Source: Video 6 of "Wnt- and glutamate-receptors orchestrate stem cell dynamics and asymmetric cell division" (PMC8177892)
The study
The authors culture single mouse embryonic stem cells (ESCs) at low density with 2.8 µm microbeads carrying covalently bound Wnt3a, a localised signal. They compare wild-type cells with cells lacking Wnt-pathway components or glutamate receptor subunits, and follow cell-bead contact and later division.

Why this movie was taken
It illustrates the tracking method. Label-free brightfield time-course of a wild-type ESC and of an ESC knocked out for the Wnt co-receptor Lrp6, each with a Wnt3a-bead. Beads are dark spheres; other beads may lie nearby. Overlaid tracks: blue, labelled 'Cell', is the cell centre; green, labelled 'Wnt3a bead', is the bead. No fluorescent marker. The file opens with a title card; the two genotypes are probably shown one after the other, but the order is not certain, and the last frame carries no genotype label. Images were taken every 1 min with a 10x objective; tracking covers 180 min. Only cells in contact with a bead throughout tracking were chosen. Scale bars 20 µm. No clock is visible in the two frames checked.

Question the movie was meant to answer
Where is the bead relative to the cell centre over time, how do bead and cell move, and does this differ between genotypes?

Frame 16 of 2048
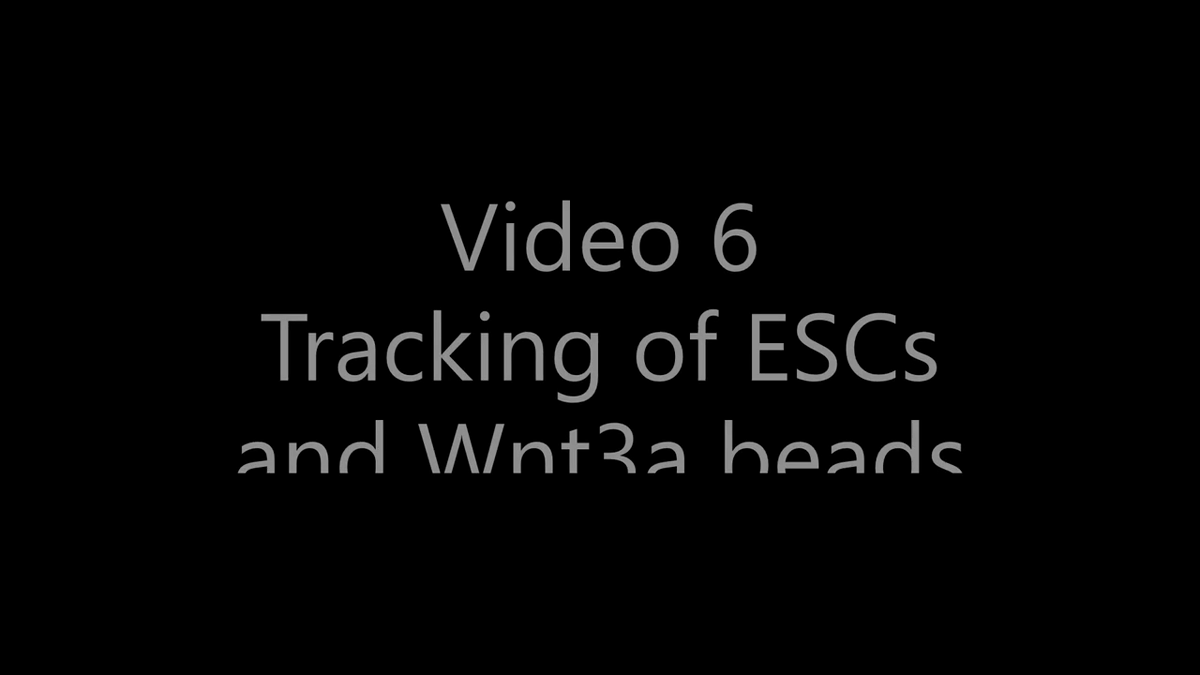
The system is a single mouse embryonic stem cell holding a Wnt3a source that touches only a small part of its surface. In the body, Wnt ligands carry a lipid and usually act at short range, so a stem cell often meets the signal from one side. The bead imitates this: Wnt3a is covalently bound, so it cannot diffuse away and should engage receptors mainly where membrane and bead meet. From other work, Wnt3a brings Frizzled together with the co-receptor Lrp5 or Lrp6, which recruits Axin and Dishevelled and stabilises β-catenin. ESCs also extend thin, actin-based protrusions that can catch a bead and draw it to the cell body.

Removing Lrp6 tests whether co-receptor engagement influences where the bead is held, although Lrp5 could partly compensate. A bead gripped through receptors linked to the cortex might stay at a steady distance from the cell centre, whereas a weakly coupled one might wander; that is a prediction. Because only cells in continuous contact were tracked, the comparison concerns positioning during contact, not the capture of beads.

The frame is still the title card, naming ESCs and Wnt3a beads, so no cell is visible and its starting state remains unknown.

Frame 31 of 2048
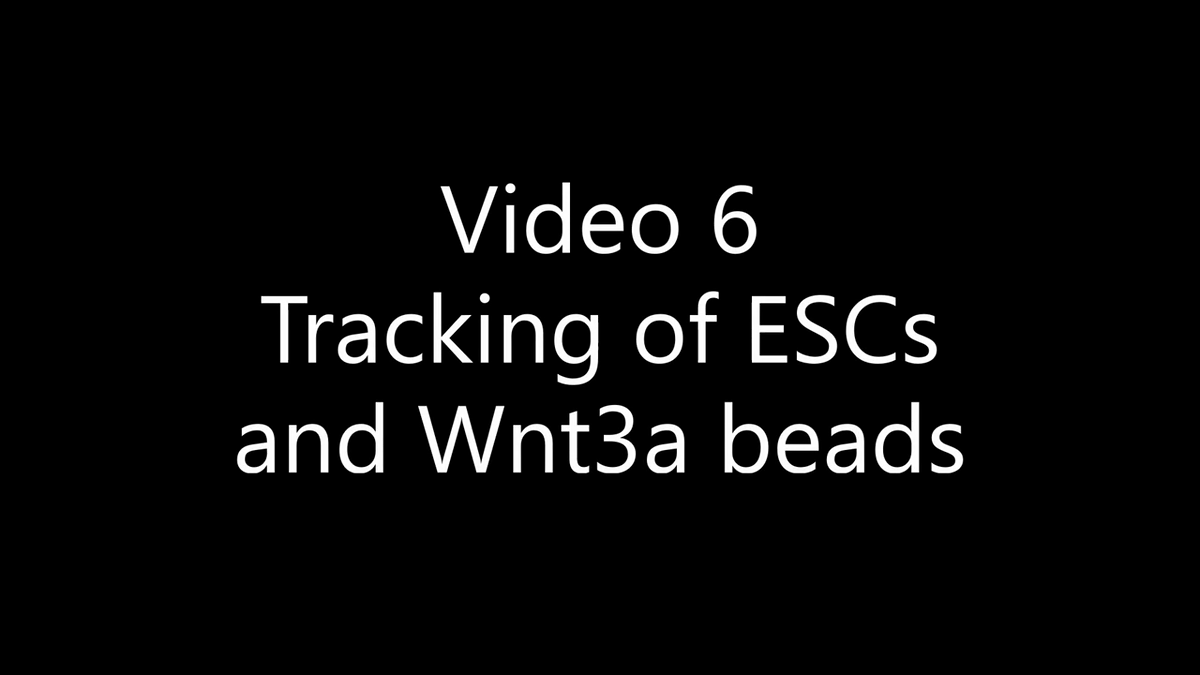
No cell or bead has appeared yet; the title card has only finished coming into view, so this interval says nothing about either genotype, and no experimental time can be counted from it.

When the cells do appear, the bead's path alone will not reveal how the cell holds it. An ESC that crawls or changes shape will carry an attached bead along, so the two can travel far while their separation stays constant. The informative quantity is the bead's position relative to the cell centre: a change there could mean that actin flow in the cortex is moving the contact site, that the cell is rolling, or that a protrusion is extending or retracting. The cell centre also shifts when the cell spreads or rounds up, so a changed distance need not mean that the bead slid along the membrane.

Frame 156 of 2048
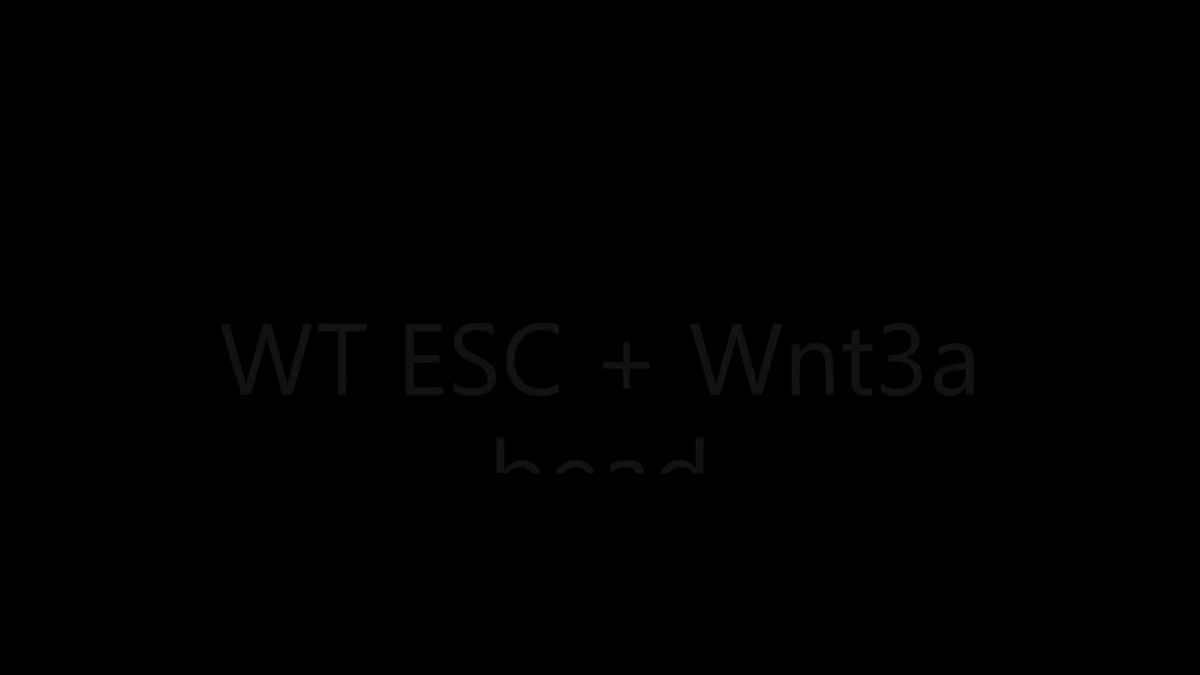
The wild-type cell comes first: a card that is just coming into view reads "WT ESC + Wnt3a bead". That settles which genotype opens the comparison, although no cell has appeared and no biology has changed.

This cell should carry its full set of Wnt receptors, with Frizzled and both Lrp5 and Lrp6 available where its membrane meets the bead. Its behaviour is therefore the baseline for how an ESC positions a Wnt3a source when co-receptor engagement is intact. From other work, ligand-bound Lrp6 clusters with Frizzled and Dishevelled into signalosomes at the membrane. Such clusters might help keep the contact in one place, but brightfield cannot show them, so only bead position can hint at it. One wild-type cell also cannot show how much ESCs vary, so any later difference from the Lrp6 knockout will be an illustration rather than proof.

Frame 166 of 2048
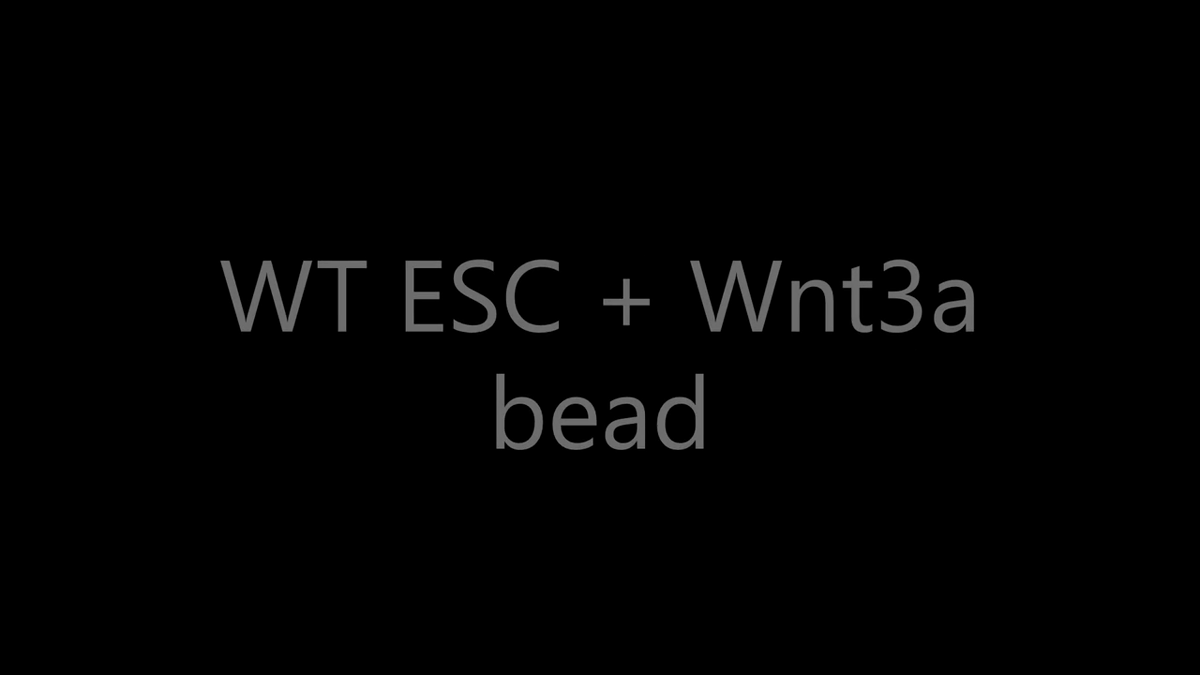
No wild-type cell is visible yet, so its biology cannot be followed over this interval. The card naming the wild-type ESC and its Wnt3a bead has become legible and is still brightening.

The pairing it announces does limit what can be concluded. This cell could hold its bead through Wnt3a binding to Frizzled and Lrp5/6, but an ESC might also grip a 2.8 µm particle through general membrane adhesion or by starting to engulf it. Bead position alone would not separate these possibilities. The Lrp6 knockout helps because it should remove one specific receptor while probably leaving general adhesion largely intact, although it does not replace a bead without active Wnt3a as a control. In earlier ESC work, cells recruited active Wnt3a beads after 76% of contacts but inactivated ones after only 31% [PMC7132109], so some recruitment does not need the active ligand.

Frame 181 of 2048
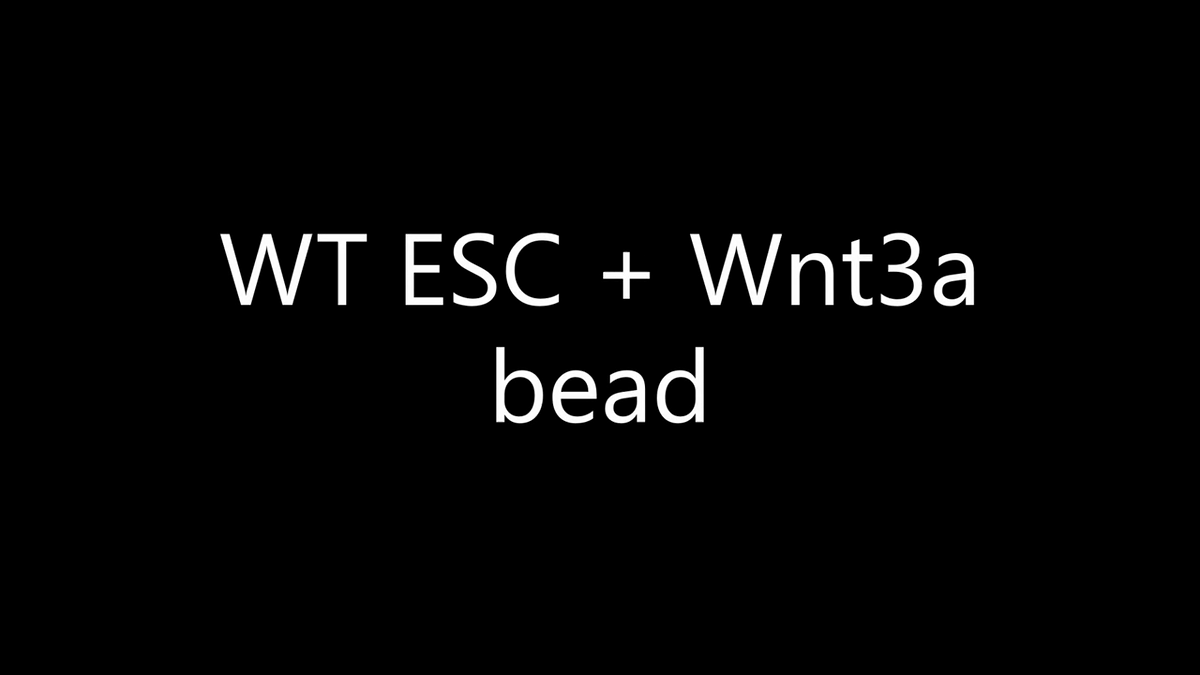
The wild-type ESC and its bead are still out of sight, because the genotype card is only now reaching full strength, and nothing here counts as experimental time.

The sampling does determine which cell processes the tracks can reveal. From other work, thin actin protrusions extend and retract within seconds to minutes, so images taken every minute would catch sustained pulling on a bead but miss brief tugs, and at 10x the thinnest protrusions may be hard to see. Receptor clustering occurs within minutes and β-catenin accumulates over an hour or more, so 180 min is long enough for both, though neither is visible in brightfield. Mouse ESCs typically divide about every 12 h, so three hours covers only part of a cell cycle and should mostly report how the cell handles its bead between divisions.

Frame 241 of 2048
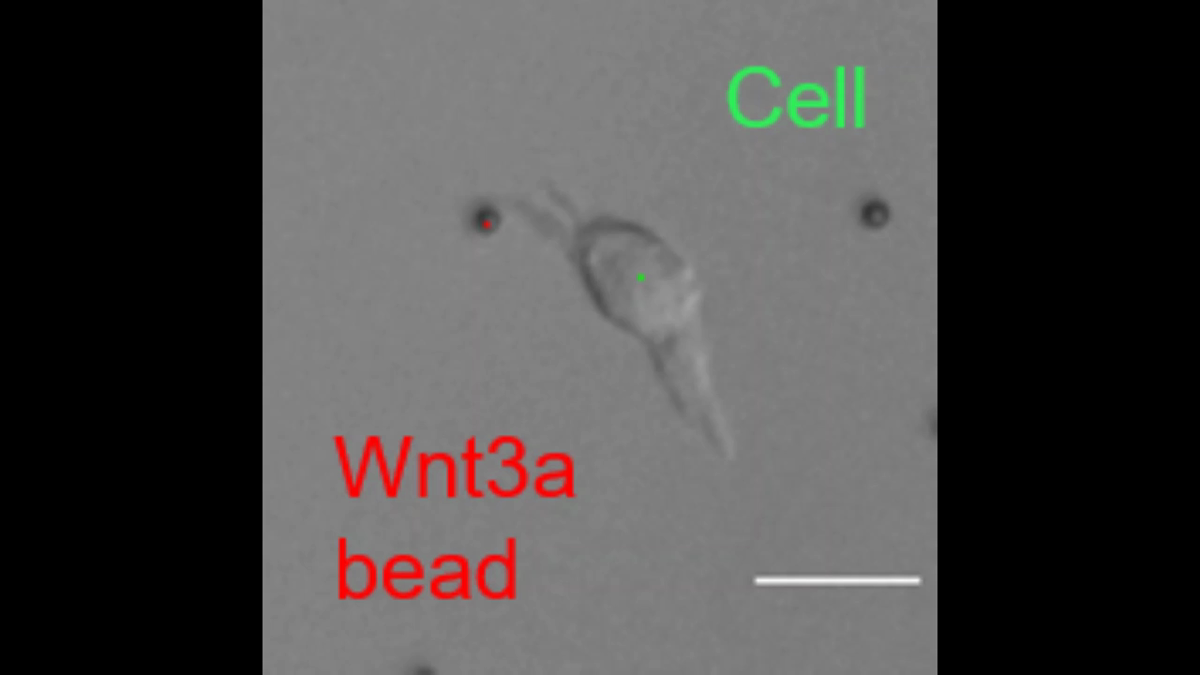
The wild-type ESC has protrusions directed toward its Wnt3a bead, which lies off the cell body. The body is elongated, with two slender processes on the bead-facing side, one pointing almost to the bead, and a tapered process about 15 µm long at the opposite end. By the scale bar, the tracked bead lies about 20 µm from the cell centre, roughly 11 µm beyond the body edge. The visible process tip stops about 3 µm short of the bead, so contact itself cannot be seen; selection for continuous contact implies a thin link there, perhaps a fine cytoneme of the kind described for ESCs meeting Wnt3a beads [PMC7132109].

The slender processes are probably actin-rich, and Wnt3a may engage receptors near their tip, far from the nucleus. The opposite process could be a trailing tail or a second adhesion site; one image cannot show direction of travel. Another bead lies beyond the cell's visible reach. This is the wild-type starting position; whether the bead is drawn in remains open.

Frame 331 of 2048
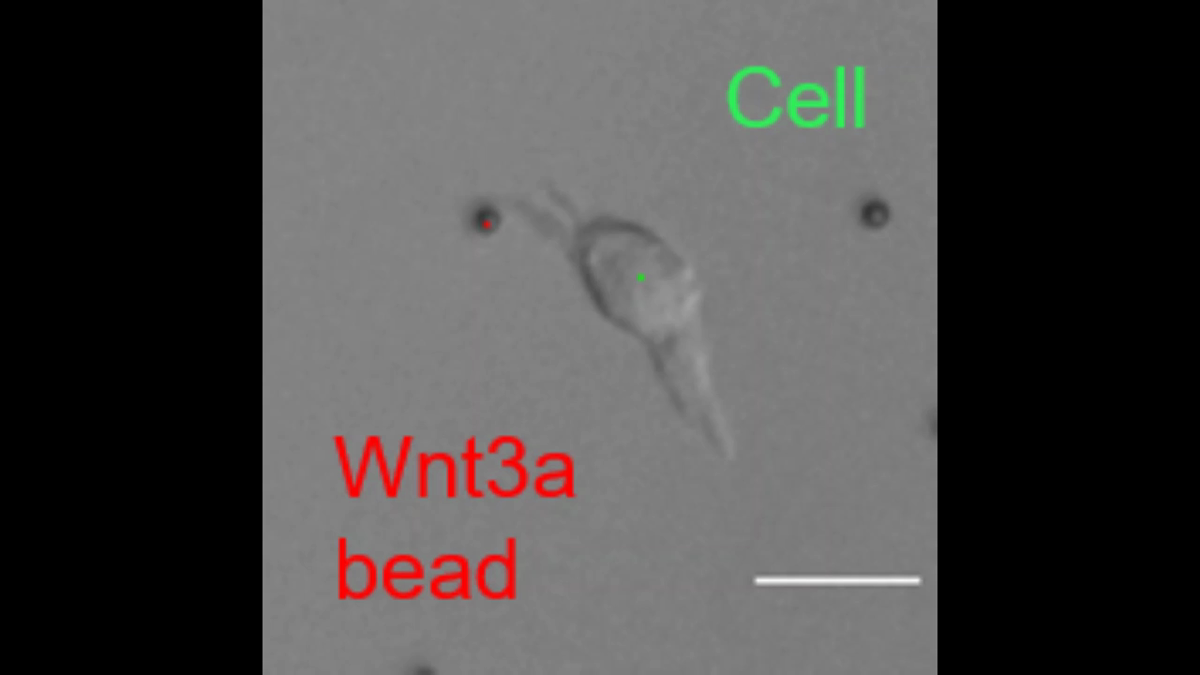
The wild-type ESC shows no change in this interval: its body outline, both bead-facing processes, the long opposite process and the bead all keep the same positions. Slender actin-rich processes on a living cell rarely hold their exact shape across successive one-minute images, and neither track has begun to lengthen. This is the opening time point held still, and it should not be read as evidence that the cell anchors its bead steadily.

The starting state still stands, with the Wnt3a source about 20 µm from the cell centre and an unresolved gap between the visible process tip and the bead. A thin filopodium, or cytoneme-like process, probably spans it. If so, later shortening of that link should bring bead and cell body together, while a lasting gap would suggest weak pulling or a bead stuck to the substrate.

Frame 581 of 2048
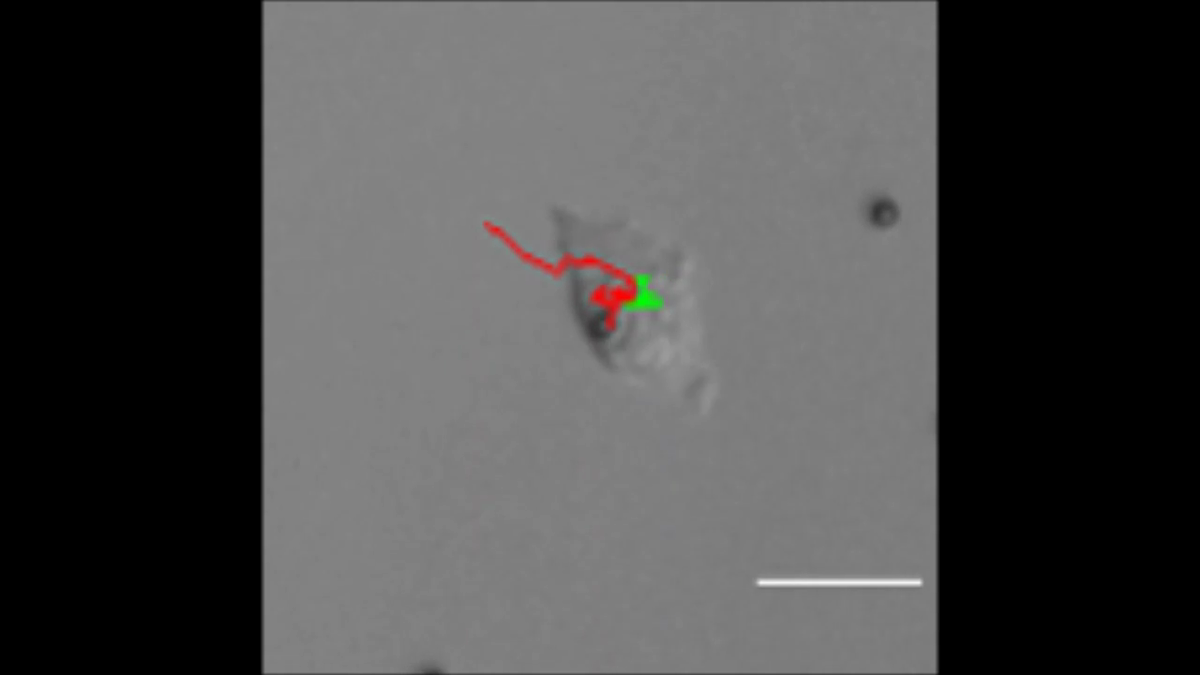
The wild-type ESC has pulled its Wnt3a bead in. If the run spans 180 min, the bead came about 10 µm closer and reached the body edge in roughly 4 min, and lay within 1–3 µm of the cell centre by about 12–15 min. It travelled about 20 µm while the cell centre shifted only a few micrometres, so the cell did not simply crawl to it. The neighbouring bead barely moved, which argues against drift and means the tracked bead was not firmly stuck.

The bead-facing process bent onto the bead in the first minutes and carried it inward on a small lobe. Processes on that side then stayed extended after the bead had reached the body, so withdrawal of a whole protrusion does not explain the later inward movement. Rearward actin flow along the surface, or shortening of a finer link, is more likely.

The bead then moved back outward to about 6 µm from the centre, near the smooth edge. Meanwhile the opposite process withdrew, the projected cell area fell by about a fifth, and the bead-facing margin broadened. Brightfield cannot tell whether the bead sits on the membrane or is being engulfed, nor whether Lrp6 drove the pull.

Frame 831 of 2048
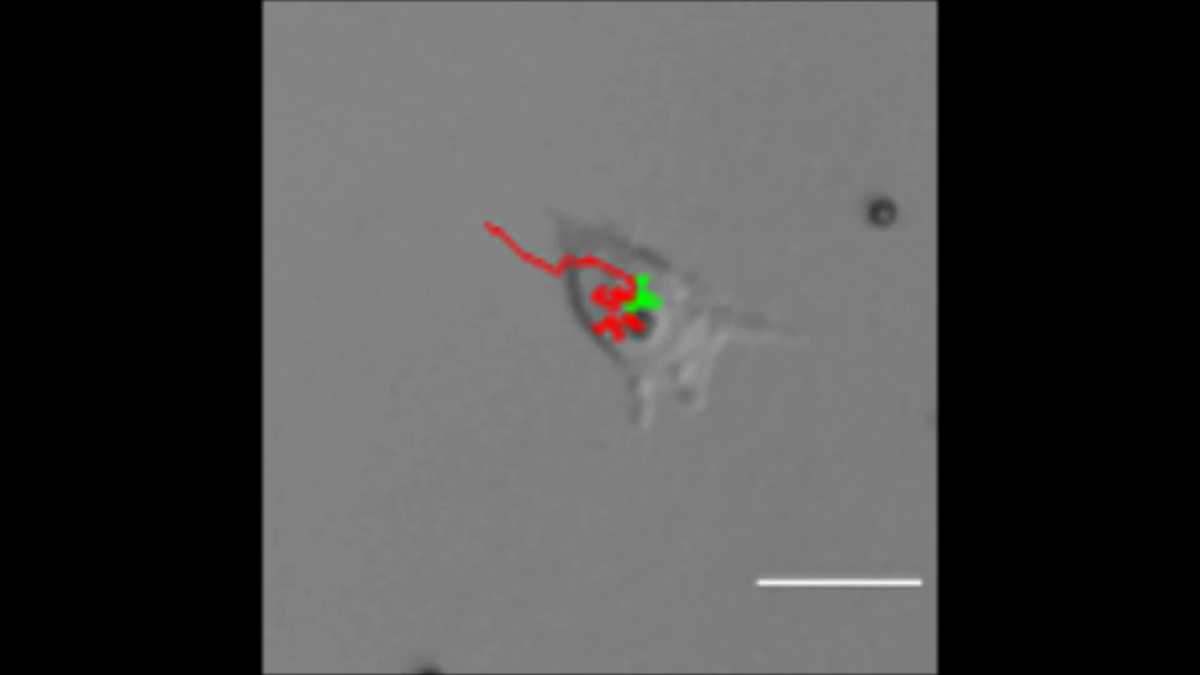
The wild-type ESC keeps its Wnt3a bead but does not fix it in one place. The bead first lingered near the smooth edge, then crept inward in small steps and now lies about 2 µm from the cell centre, a third of its earlier separation. The cell centre stayed within a small patch, so most of this change is bead movement relative to the cell. Inward cortical actin flow could carry a surface-bound bead this way, as could transport after engulfment; brightfield cannot separate them. This is the second inward movement over the body, which weakens the prediction that receptor-linked contact holds a steady distance.

Meanwhile the cell's protrusive activity is concentrated on the margin away from the bead's original position. Ruffles and short processes form there and withdraw within minutes, and a thin process about 10 µm long has now extended. None reaches the neighbouring bead. With no net crawling, the cell is probably probing its surroundings while adhesion elsewhere holds it in place.

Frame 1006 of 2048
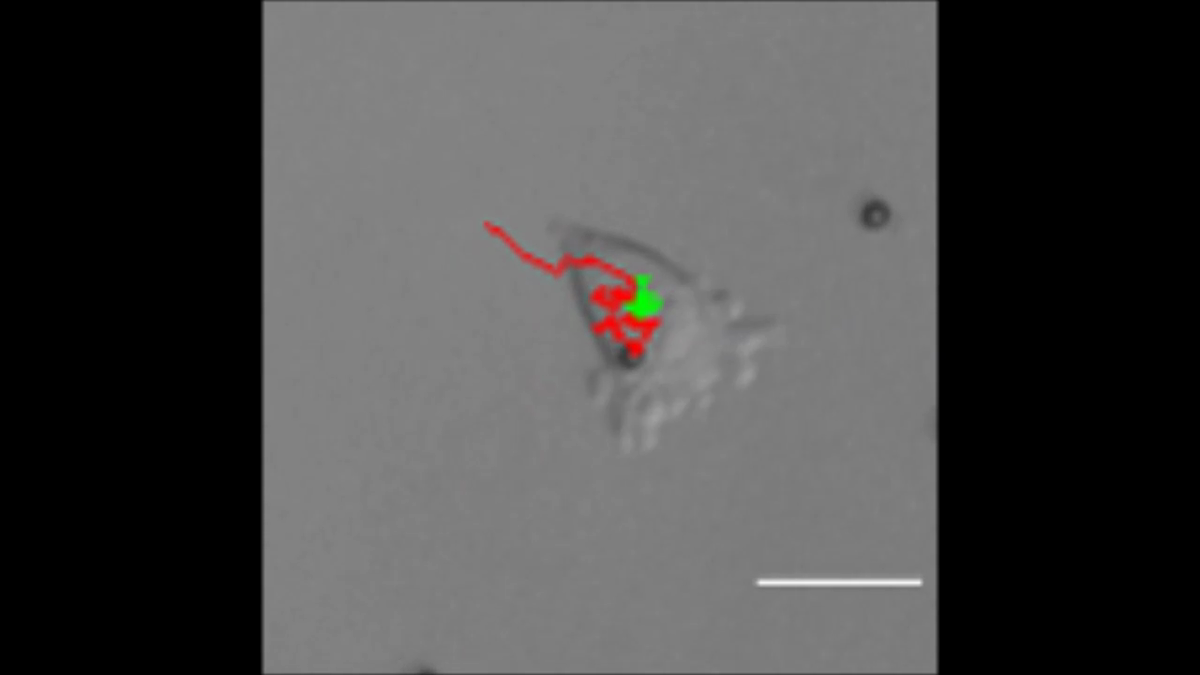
The wild-type ESC is still repositioning its Wnt3a bead, and the inward shift has reversed. The bead first crept another 1–2 µm past the centre toward the ruffled side, then moved outward to where the smooth flank meets the ruffled margin. It now lies about 5 µm from the cell centre, while the neighbouring bead shifted by less than 1 µm. Steady inward actin flow cannot explain this second reversal alone; shifting local cortical flows, membrane remodelling or transport after engulfment remain possible.

The cell is also more clearly polarised, with a tapered, smooth end pointing to where the bead began, opposite a broad ruffled margin. The cell spread on the ruffled side, its projected area growing by roughly a sixth. There, the long process withdrew, another about 10 µm long extended and thinned away, and short ruffles took over. This actin turnover brings little net movement, probably because the tapered end stays anchored.

